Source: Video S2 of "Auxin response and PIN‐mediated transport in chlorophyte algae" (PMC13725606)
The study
The authors add the plant hormone auxin (indole-3-acetic acid, IAA) to cultures of single-celled green algae, measure growth, cell division and auxin uptake and release, and test whether algal relatives of plant PIN auxin transporters carry auxin.

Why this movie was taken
It follows single cells at a high auxin dose. Chlamydomonas reinhardtii (the paper's strain is CC-4533) is held in a Tulip microfluidic chamber, whose two angled walls narrow to the right, and treated with 50 µM IAA. Single panel: greyscale transmitted light with a red overlay. The paper does not name the red signal for this movie; it is probably chlorophyll autofluorescence. The printed clock, read as hours:minutes, runs from 00:00 to 15:50, about 10 min per frame, although the supplement says the recording ends at 10 h. Scale bar 10 µm.

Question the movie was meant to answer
What does a single algal cell do over many hours in 50 µM IAA, in terms of division and appearance?

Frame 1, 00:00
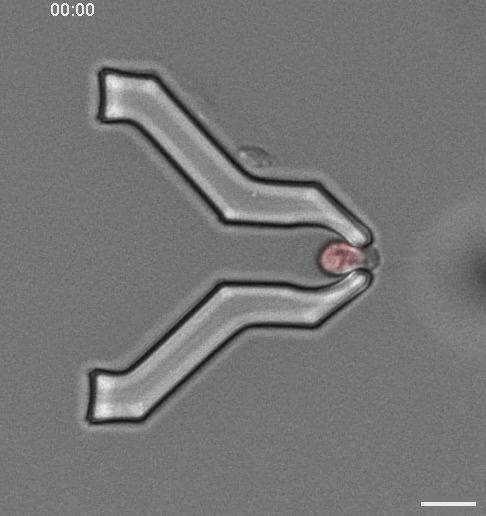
The system is a single *Chlamydomonas reinhardtii* cell, held by medium flow where the trap walls narrow. One cup-shaped chloroplast fills most of such a cell and opens toward the front pole, where the nucleus, contractile vacuoles and two cilia lie. The red signal, probably chlorophyll autofluorescence, therefore reports the chloroplast and its pigment rather than auxin. Chlamydomonas normally grows through a long G1, often to several times its starting size, then divides in rapid succession inside the mother wall and hatches 2, 4 or more daughters. The experiment asks whether 50 µM IAA changes that growth, division or appearance. IAA is a weak acid that can partly cross membranes unaided, while algal PIN relatives may export it.

At the start the cell is undivided and pigmented: the chloroplast-bearing body is about 8 by 6 µm, with uneven internal texture and no cleavage furrow, consistent with G1. It tapers into the gap, and a clear, chlorophyll-free bulge about 3 µm wide sits beyond it. This may be chloroplast-free front cytoplasm squeezed through, or shed wall or other material. CC-4533 is often labelled wall-deficient, but direct tests found its wall intact, only apparently thinner than a standard strain's (PMC8912731), so a fragile wall cannot be assumed. No cilia are resolved. Confinement is thus a second stress alongside auxin, and this frame cannot separate them.

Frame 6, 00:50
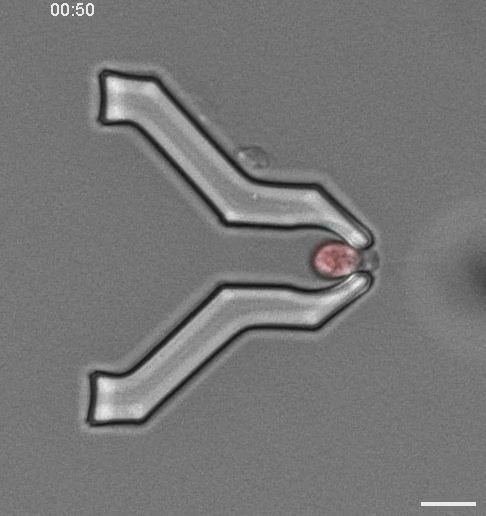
The cell remains undivided and pigmented, but its chloroplast-bearing body has filled out sideways and slid about a micrometre back from the gap. The front loses its taper and becomes blunt as the body goes from about 8 by 6 µm to a little over 8 by 6.5 µm, so it gains width much more than length. G1 growth may contribute, but a gain this large in 50 minutes would be fast for photosynthetic growth alone. Elastic rounding-up after squeezing, or some water uptake, probably adds to it.

The clear bulge stays beyond the gap, grainy and little changed in size, while a clearer boundary now separates it from the body. Its tip is drawn back only about 0.2 µm, far less than the body moves. That could be a stretching neck of front cytoplasm or simply material stuck at the gap, so its origin stays open.

The chloroplast keeps its chlorophyll signal and mottled texture, with no cleavage furrow. The cell therefore shows no obvious early damage in 50 µM IAA, and this is too early to judge any effect on division.

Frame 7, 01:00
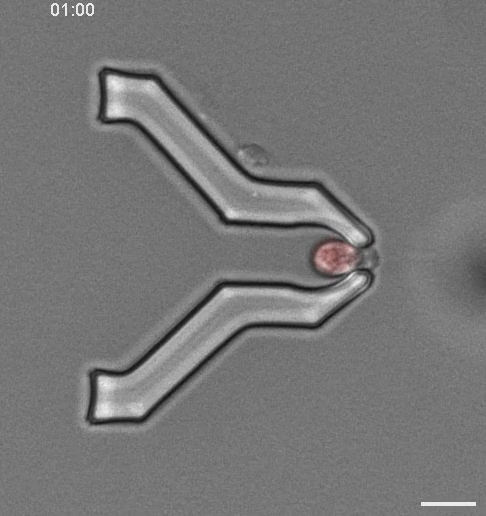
The cell stays in what looks like G1, with no visible growth or division over these ten minutes. Its chloroplast-bearing body is still a little over 8 by 6.5 µm, with a smooth outline and no cleavage furrow. That does not show that growth has stopped: even the earlier rate of filling out would add only about 0.1 µm in this time, too little to resolve here.

The mottling inside the body keeps nearly the same arrangement, so the cell has not turned appreciably in the trap. With the walls still gripping it, any cilia have not moved it, and there is no sign of chloroplast reorganisation under auxin.

The chlorophyll signal persists, so 50 µM IAA has caused no obvious bleaching in the first hour. The clear bulge also stays put beyond the gap, which leaves its origin unresolved.

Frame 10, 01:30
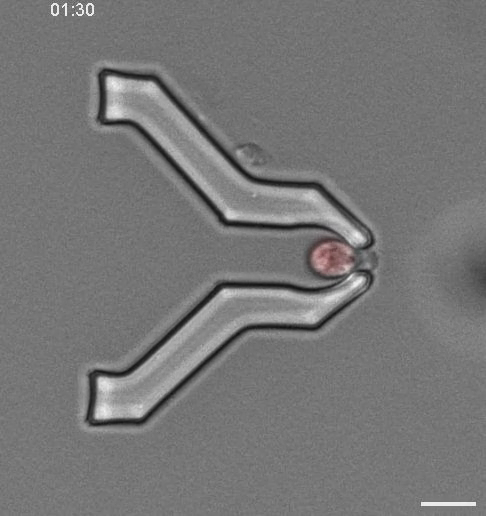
The cell is rounding up and backing out of the constriction without measurably gaining volume. Over these 30 minutes its chloroplast-bearing body shifts gradually by about half a micrometre away from the gap, becoming slightly shorter and perhaps a little wider. A rounder cell cannot sit as deep between converging walls, so continued elastic relaxation would explain the move, although slight swelling or weaker flow could contribute. Rounding without clear volume gain strengthens the view that the earlier filling out was mostly relaxation rather than G1 growth.

The clear bulge follows only slightly: its tip is drawn back another 0.2 µm, while the chlorophyll-free zone between it and the body widens. Being pulled in the same direction as the body suggests that a thin neck of cytoplasm or wall still links them and is stretching, though settling of stuck material cannot be excluded.

The chloroplast keeps its chlorophyll signal. Its patchiness changes, with a dark spot now at the front edge, but rotation or focus could cause this. No cleavage furrow appears, so 50 µM IAA still has no recognisable effect on this cell.

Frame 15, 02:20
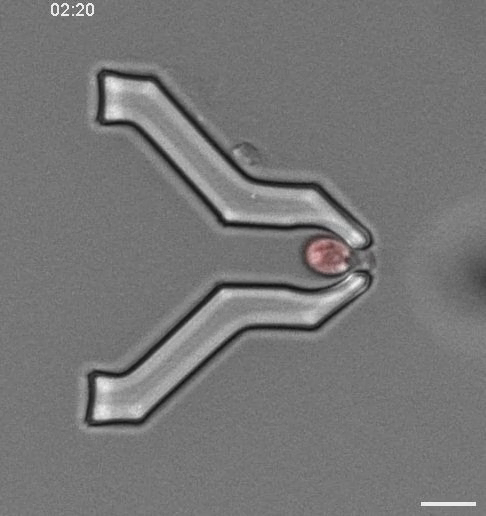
The cell continues to back out of the gap and now seems to present its front pole to it. Its chloroplast-bearing body retreats roughly 0.8 µm more, stays about 8 µm long and becomes slightly wider, near 7 µm. That could be early G1 growth, which at Chlamydomonas rates could add this much in 50 minutes, but further relaxation, rotation or mild swelling would look similar.

At the front, two bright chloroplast lobes flank a dark notch, and a clear cone tapers from it into the gap. This is probably the cup's opening, with front cytoplasm free of chloroplast. The cone appears continuous with the body, and the bulge beyond the gap is drawn back a further 0.2 µm, about 0.6 µm since the start. Both favour a cytoplasmic neck or stretched wall that still tethers the bulge to the cell.

The cell also rocks sideways between the walls, so changing texture need not mean internal reorganisation. Its chlorophyll signal persists and no furrow appears: 50 µM IAA has caused no obvious damage, and the lack of division remains uninformative.

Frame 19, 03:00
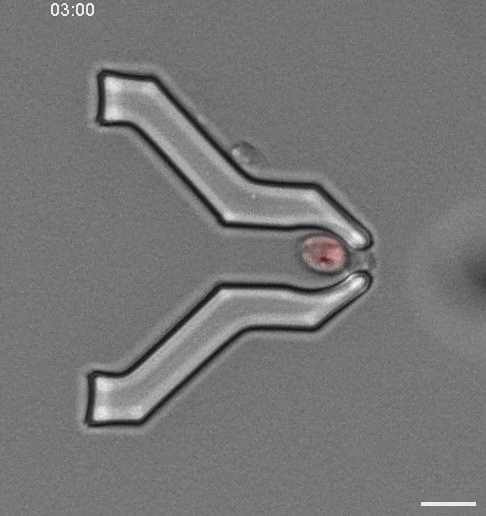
The cell has turned within the trap, probably because its link to the material in the gap has parted. The chloroplast notch still faces the gap at 02:40. By 02:50 it has gone from that edge and a dark spot lies inside the body, and by 03:00 the long axis is tilted. A turn this abrupt is more likely passive rolling in the flow or ciliary beating than chloroplast remodelling, but no cilia are resolved. The spot could be the cup's opening seen more face-on, the eyespot or the pyrenoid.

The bulge, which had crept back with the body until about 02:40, now stops moving and does not turn with the cell, and the clear cone is no longer distinct. A neck that stretched and then broke, or slipped off, would explain all three changes, though the break itself is not seen.

A thin clear rim now shows at the rear, perhaps front cytoplasm turned upstream or a loosened wall, though defocus could mimic it. At about 8 by 7 µm, with chlorophyll signal and no furrow, the cell shows no measurable growth or division. At three hours, that does not demonstrate inhibition by IAA.

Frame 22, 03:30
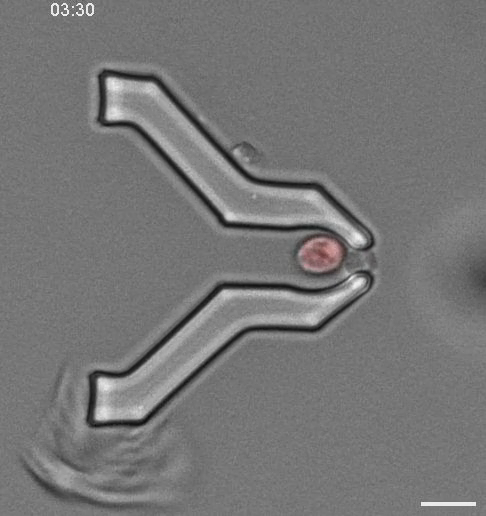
The cell is still turning in the trap, and this now looks active, because it shows cilia. The dark spot seen at 03:00 is gone by 03:10 and the internal pattern differs in every frame, as expected if a lobed chloroplast is viewed from changing angles. At 03:20 two thin lines, up to about 7 µm long, spread upstream from two close points on the rear edge. Their pairing, length and common origin fit the two cilia of the front pole, which has therefore turned upstream. They are caught in that one frame and not evident at 03:30, as expected of moving or out-of-focus cilia.

The body also backs off the gap by another half micrometre or so, mostly by 03:10, and is now slightly rounder. The chlorophyll-free material stays behind without moving: a grainy, rounded patch with a pale outline fills the gap next to the bulge. With the front pole facing the other way, it is no longer a visible tether, and is more likely shed cytoplasm or an old wall, such as a mother wall.

At about 8.5 by 7 µm, with its chlorophyll signal and no furrow, the cell shows at most slight growth, and still no recognisable effect of IAA.

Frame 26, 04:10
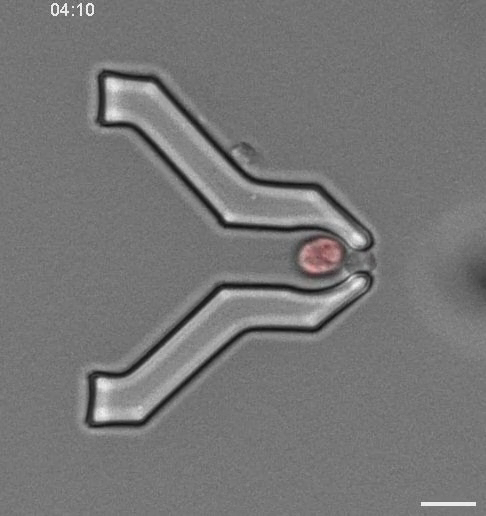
The cell stays alive-looking and undivided while it keeps reorienting. Its chloroplast pattern changes from frame to frame, and by 04:10 its long axis is tilted, with a paler lobe at the rear and a darker-centred region toward the gap. At 04:00 the chlorophyll signal briefly sits off the cell outline, spilling past one side and leaving the other bare, then realigns by 04:10. The cell probably moved between the two exposures, which would fit ciliary rocking, although a shift between the channels would look the same. It is not pigment loss. No cilium is resolved in this interval, but the pair seen at 03:20 makes active turning the likelier cause.

The dark band between chloroplast lobes is not yet a cleavage furrow, because the outline stays smooth and the pattern is still shifting. The body, about 8.5 by 7 µm, shows no measurable growth. The material in the gap stays put as the cell turns, further favouring detachment. Four hours in IAA has caused no visible bleaching or lysis, but slow growth cannot be blamed on auxin from this cell alone.

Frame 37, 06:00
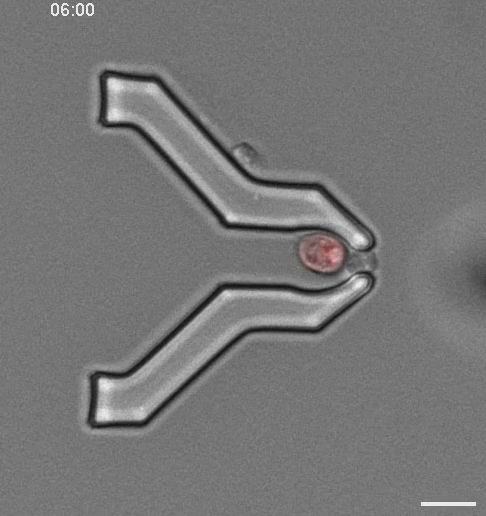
The cell is still undivided at six hours and keeps rocking and turning, which fits its live cilia. Its long axis tips first toward one wall and then the other, reversing several times. A bright round patch, refractile in transmitted light and perhaps the pyrenoid, becomes recognisable at 04:40; it lies at the upstream end at 05:20 but faces the gap from 05:30 onward, so the cell flipped end for end within ten minutes. Steady flow alone would more likely press the cell into one resting position. At 04:30 the chlorophyll signal again sits about a micrometre off the outline, on the opposite side from 04:00, then realigns; the reversal and intermittency favour movement between exposures over a fixed channel offset. A faint trace lies upstream of the cell at 04:30, but it is too weak to call a cilium.

The interior looks more coarsely patchy from about 05:00. That could reflect viewing angle, focus, or starch and vacuole changes, so I would not call it auxin stress. At roughly 8.5–9 by 7–7.5 µm, the body shows at most slight growth. Its smooth, furrow-free outline and retained chlorophyll show no overt toxicity, while the inert material in the gap remains apparently detached.

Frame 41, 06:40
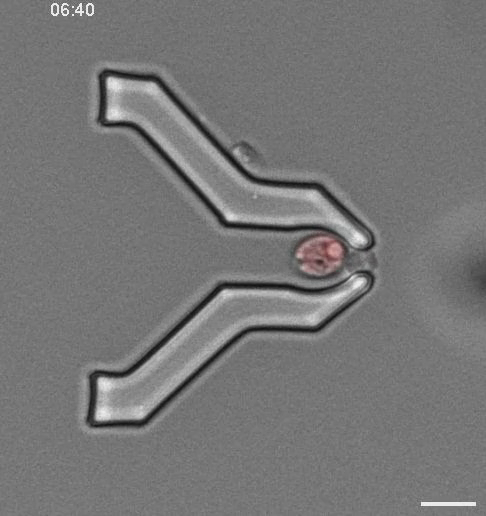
The cell now shows its front-to-back polarity and is probably swimming against the trap. At 06:10 a faint thin line, roughly 7 µm long, runs upstream from its rear side, matching in length the cilia glimpsed at 03:20. A smooth, round body about 2–2.5 µm wide lies at the gap-facing end at 06:10, 06:20 and 06:40. This is probably the pyrenoid, the starch-sheathed Rubisco compartment at the chloroplast base, opposite the cilia. At 06:30 the cell looks nearly circular, as if seen end-on, then elongates again, so it is still turning.

By 06:40 a notch parts two chloroplast lobes at the upstream end. The cup's opening explains it best, but furrows also start at the front pole, so persistence matters. A recent cilium argues against division, since cilia are normally resorbed first.

At about 9 by 8 µm, the cell has probably grown slowly in 50 µM IAA: its estimated volume is about a quarter above that at 02:20, once most of the rounding-up was over.

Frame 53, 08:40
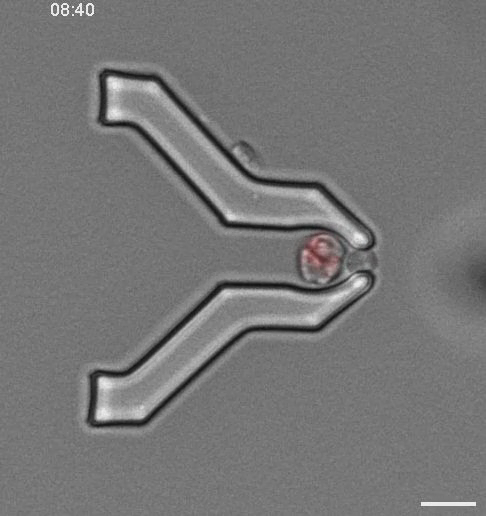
The cell has probably entered division about eight hours into IAA, so 50 µM auxin seems not to have blocked cleavage here. Between 07:00 and 07:20 the cell turns across the channel, with the pyrenoid at one wall and the clear cup opening at the other, which supports reading the 06:40 notch as the cup's opening. It then largely keeps that orientation. Resorbed cilia would explain the end of the rocking, though wedging could too.

By 08:00 the single pyrenoid is no longer distinct; in other work the mother's pyrenoid dissolves during division (PMC13086578). A dark band crosses the cell at 08:10, and at 08:20 a sharp cleft separates two halves. By 08:40 an oblique chlorophyll-rich band crosses between rounded lobes, inside a smooth outline that probably includes the mother wall. Overall size barely changes, as expected when cleavage partitions existing cytoplasm.

Chlamydomonas usually cleaves lengthwise, but this cleft crosses the earlier front-to-back axis; the protoplast may have rotated within its wall, as is known before cleavage. A folded chloroplast remains possible, and daughter number cannot yet be judged. The paper's mock cell is still uncleft with an intact pyrenoid at 08:40 on the same printed clock, so nothing here suggests a delay, though that is one cell against one.

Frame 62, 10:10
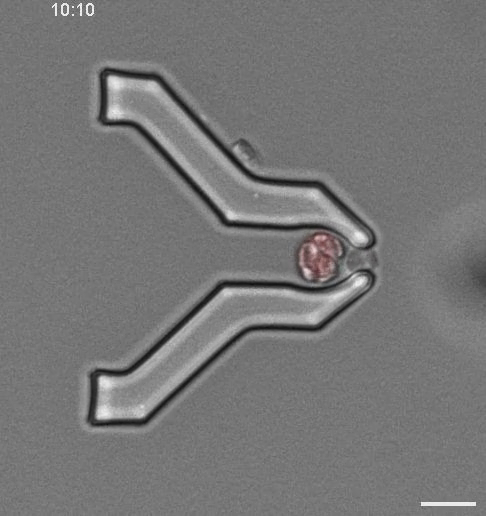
The cell has gone beyond a single cleavage, and one mother cell is becoming a cluster of probably four daughters in 50 µM IAA. Until 09:20 the oblique chlorophyll-rich band persists and sharpens, probably where the first two daughters' chloroplasts press together along the division plane. By 09:40 further clefts appear, and by 09:50 they meet in a Y between at least three lobes; a fourth may lie out of focus. Their persistence makes the folded chloroplast I allowed for at 08:40 unlikely.

The chlorophyll signal now spreads through all the lobes, as expected if each daughter inherits part of the chloroplast. The cluster stays about 9 by 8 µm, so this is partitioning without growth, typical of multiple fission.

Between 10:00 and 10:10 the lobes change arrangement and a deep notch opens on the gap-facing side, so daughters are rounding up or the cluster is turning. They remain together, probably held by the mother wall, which is not clearly resolved, and none has hatched. Auxin has not blocked repeated division here. At this clock time the mock cell shows only its first cleft, so these two cells give no hint that IAA slows cleavage.

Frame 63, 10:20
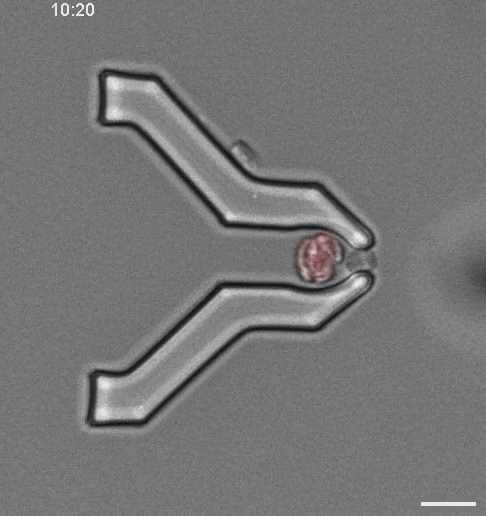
The daughters are still packed together as one cluster, probably four, and are shifting against one another or turning together rather than separating. The Y-shaped junction of clefts seen at 10:10 gives way to longer lobes running across the channel, with blurrier boundaries. That fits daughters overlapping in depth and now seen from another angle, so it is not evidence of a further cleavage round or of fusion.

The gap-facing notch persists and a lobe now curls past it toward the gap, which supports a real boundary between daughters. A shallow dent also appears at the edge near one wall, so the daughters are probably rounding up individually. The cluster keeps its size, about 9 by 8 µm, and moves only slightly away from the gap.

Chlorophyll signal remains in all visible lobes, with no sign of lysis. No daughter has hatched, so the mother wall or cell-to-cell adhesion probably still holds them, though no separate wall is resolved.

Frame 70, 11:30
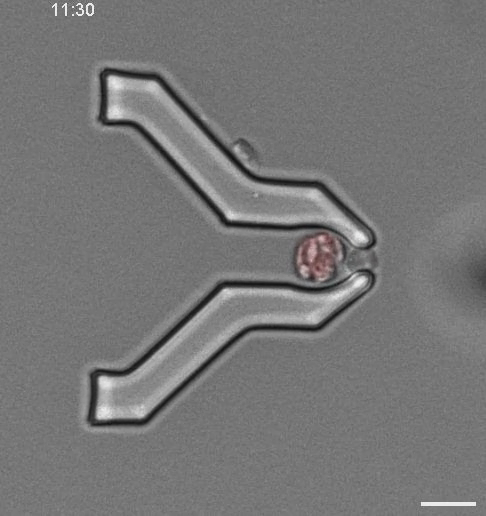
The daughters have settled into a stable packed cluster, so the system is probably in the pause between the last cleavage and hatching. The rearrangement seen at 10:10–10:20 does not continue: the elongated upstream lobe, the lobes beside the wall and the gap-facing notch hold their relative positions for 70 minutes. In other Chlamydomonas cultures, daughters at this stage build their own walls and regrow cilia before secreting the enzyme that digests the mother wall, but none of these steps is visible here.

By 11:30 the boundaries between lobes look crisper, while the cluster, about 9.5 by 8 µm, is at most 0.3 µm wider. Daughters rounding up or taking up a little water would explain this, though sharper focus could produce all of it. A dark-centred spot in one lobe might be an inherited or re-formed pyrenoid.

Chlorophyll signal persists in every visible lobe, so 50 µM IAA has caused no obvious lysis or bleaching after division. Four remains the likely count. The mock cell's daughters are likewise settled in a packed cluster by 11:30, so a pause of this kind is not peculiar to auxin.

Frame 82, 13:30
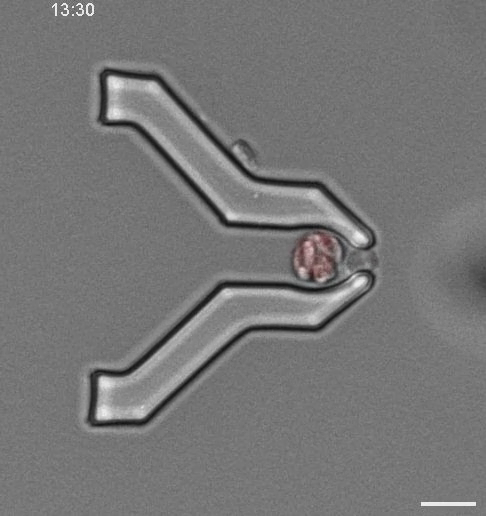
The daughters remain an unhatched, stationary cluster for almost the whole two hours. Every lobe I could follow keeps its neighbours, and the chlorophyll-bearing area does not measurably change, at about 9.5 by 8.5 µm. The upstream edge creeps back by roughly 0.4 µm, which slight rounding or a small drift away from the gap would explain; growth inside the mother wall is not shown.

By about 12:50 a thin pale line separates the lobes nearest the gap, and it is clearest at 13:30. It probably marks a cleft widening or new daughter walls forming between cells, although focus contributes. The dark-centred spot seen at 11:30 stays in its lobe until about 13:20, long enough for an organelle such as a pyrenoid, and is indistinct at 13:30. In that last frame the lobes' pattern also changes slightly for the first time in hours, through focus or the start of movement.

No cilia or rocking are visible. Chlorophyll signal persists without lysis. Three clock hours of retention need not mean slow release: the mock cell's daughters stay packed for a similar time after their clefts form, so neither auxin nor abnormal trapping has to be invoked.

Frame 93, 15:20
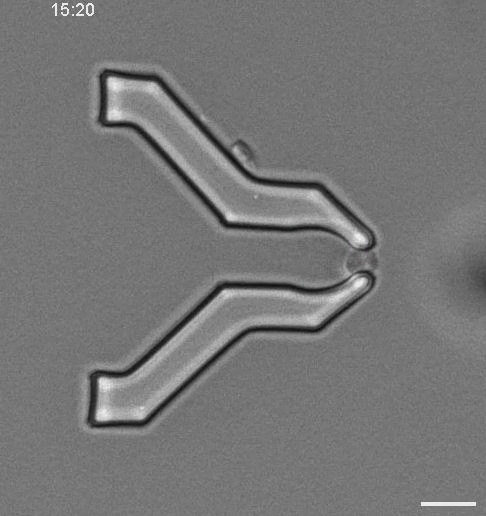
The daughters probably hatched and swam away, completing a division cycle in 50 µM IAA. The long pause ends by 13:40, when the lobes rearrange and a sharp boundary opens between them; this arrangement then holds until 14:00. By 14:10 the lobes part further at a deep upstream notch. Between 14:10 and 14:20 the cluster abruptly lengthens from about 9 to 11 µm, and two chlorophyll-rich bodies lie apart with clear material around them, within what looks like a common envelope. This fits daughters loosening inside a mother wall that hatching enzyme is softening, with regrown cilia adding movement, though neither is resolved.

By 14:30 the trap is empty, with no pigmented debris or obvious wall shell, which argues against lysis in place. Individual escape falls between two frames and was not captured, so the cluster could have left whole or been flushed. The undisturbed material in the gap suggests an exit upstream or out of the focal plane, and shows that this material was separate from the cells by then.

IAA did not prevent division here. The mock cluster also rearranges, at about 14:40, but is still in its trap at 15:20, so there is no sign that auxin held these daughters back.

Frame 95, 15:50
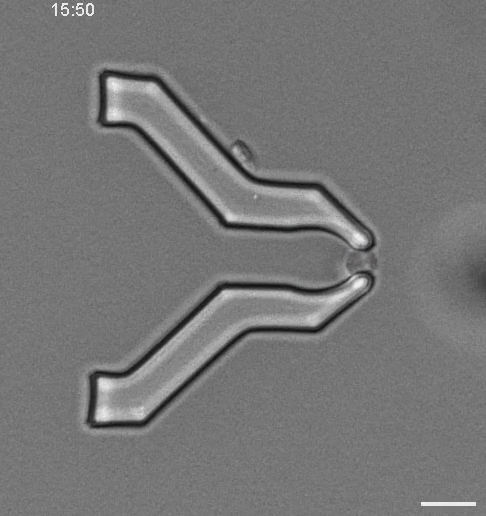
The trap stays empty for the final half hour: no daughter returns, no new cell is caught, and no chlorophyll signal or wall shell appears. Cells that had hatched and swum off would leave this, but so would a cluster flushed out whole, so hatching remains an inference.

The pale-rimmed, chlorophyll-free material in the gap is unchanged, behaving as inert residue, probably shed cytoplasm or old wall. It has kept its place since about 03:00, so it needed no living cell to maintain it.

Over the whole movie, one cell in 50 µM IAA kept its pigment, filled out to nearly twice its starting apparent volume, much of that early rounding-up, and stopped rocking. It cleaved from about 08:20 into probably four daughters, which paused for hours as a cluster before leaving. This dose therefore did not prevent division here. If the recording really lasted 10 h, those clock times shrink by about a third. The mock movie carries the same clock, and its cell cleaved about an hour and a half later, so this pair gives no evidence of a delay; a rate effect in either direction needs more cells.

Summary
One walled *Chlamydomonas* cell, caught where the trap narrows, went through what looks like a multiple-fission cycle: growth as a single cell, then repeated cleavage without growth. At 00:00 its body was squeezed to about 8 by 6 µm. By 02:20 it had rounded up and backed out of the gap. Chlorophyll-free material crept back with it until about 02:40, then stayed behind. The cell turned free, showed a pair of thin lines, probably cilia, at 03:20, and rocked until about 07:20. Its apparent volume nearly doubled by 06:40; much of that came with early rounding-up, and about a quarter was added after 02:20.

The pyrenoid was lost from view by 08:00, a cleft was sharp by 08:20 and further clefts met by 09:50, giving probably four daughters that share the chloroplast. The cluster stayed packed and unchanged in size from 10:20 to 13:30, rearranged by 13:40, lengthened by 14:20 and was gone by 14:30, probably hatched. The signal, probably chlorophyll, persisted until the cells left. These times shrink by about a third if the recording lasted 10 h.

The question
In 50 µM IAA this cell stayed pigmented and intact and divided: it is undivided at 06:00, cleft from 08:20, and a multi-lobed cluster at 10:20. The dose did not block division in this cell, and caused no visible bleaching or lysis. Two or more rounds of cleavage are fairly clear; the count of four is probable, because lobes overlap in depth. Hatching is inferred from the loosened cluster at 14:20 and the trap empty from 14:30.

The mock movie, on the same printed clock, shows no advantage for the untreated cell. That larger cell cleaved at about 09:40–09:50, had three or more lobes by about 11:00, stayed packed until it rearranged near 14:40, and was still trapped at 15:50. So this pair gives no sign that auxin delayed cleavage or prolonged the pause. It cannot exclude a population effect: in nitrogen-limited cultures, IAA above 10 µM lowered cell density, by almost 70% at 100 µM (PMC10805672). One cell per condition, of different starting sizes, cannot settle rates.

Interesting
1. The cell left chlorophyll-free material in the gap, yet later divided. Its tip was drawn back about 0.7 µm as the cell withdrew, stopped as the cell turned, and then never moved. A neck of cytoplasm or wall that stretched and parted would explain this. Moderate confidence in the early link, low in what it was. Wall and membrane dyes, with a cytosolic reporter, would tell.

2. Rocking stopped about an hour before the cleft, which crossed the earlier front-to-back axis. The mock cell also cleft across its pyrenoid-marked axis, so this is not an auxin effect; rotation of the protoplast inside its wall could explain both. The mock cell lay still for hours before cleaving, so stopping alone does not signal division. Tagged cilia, basal bodies and tubulin, filmed faster, would test it.

3. The daughters stayed packed for a little over three clock hours before rearranging, in IAA and in mock alike. That points to the normal time needed for walls, cilia and hatching enzyme, or to the trap, rather than to auxin. Low confidence from two cells. Compare many trapped and free cells, and add hatching enzyme to clusters.

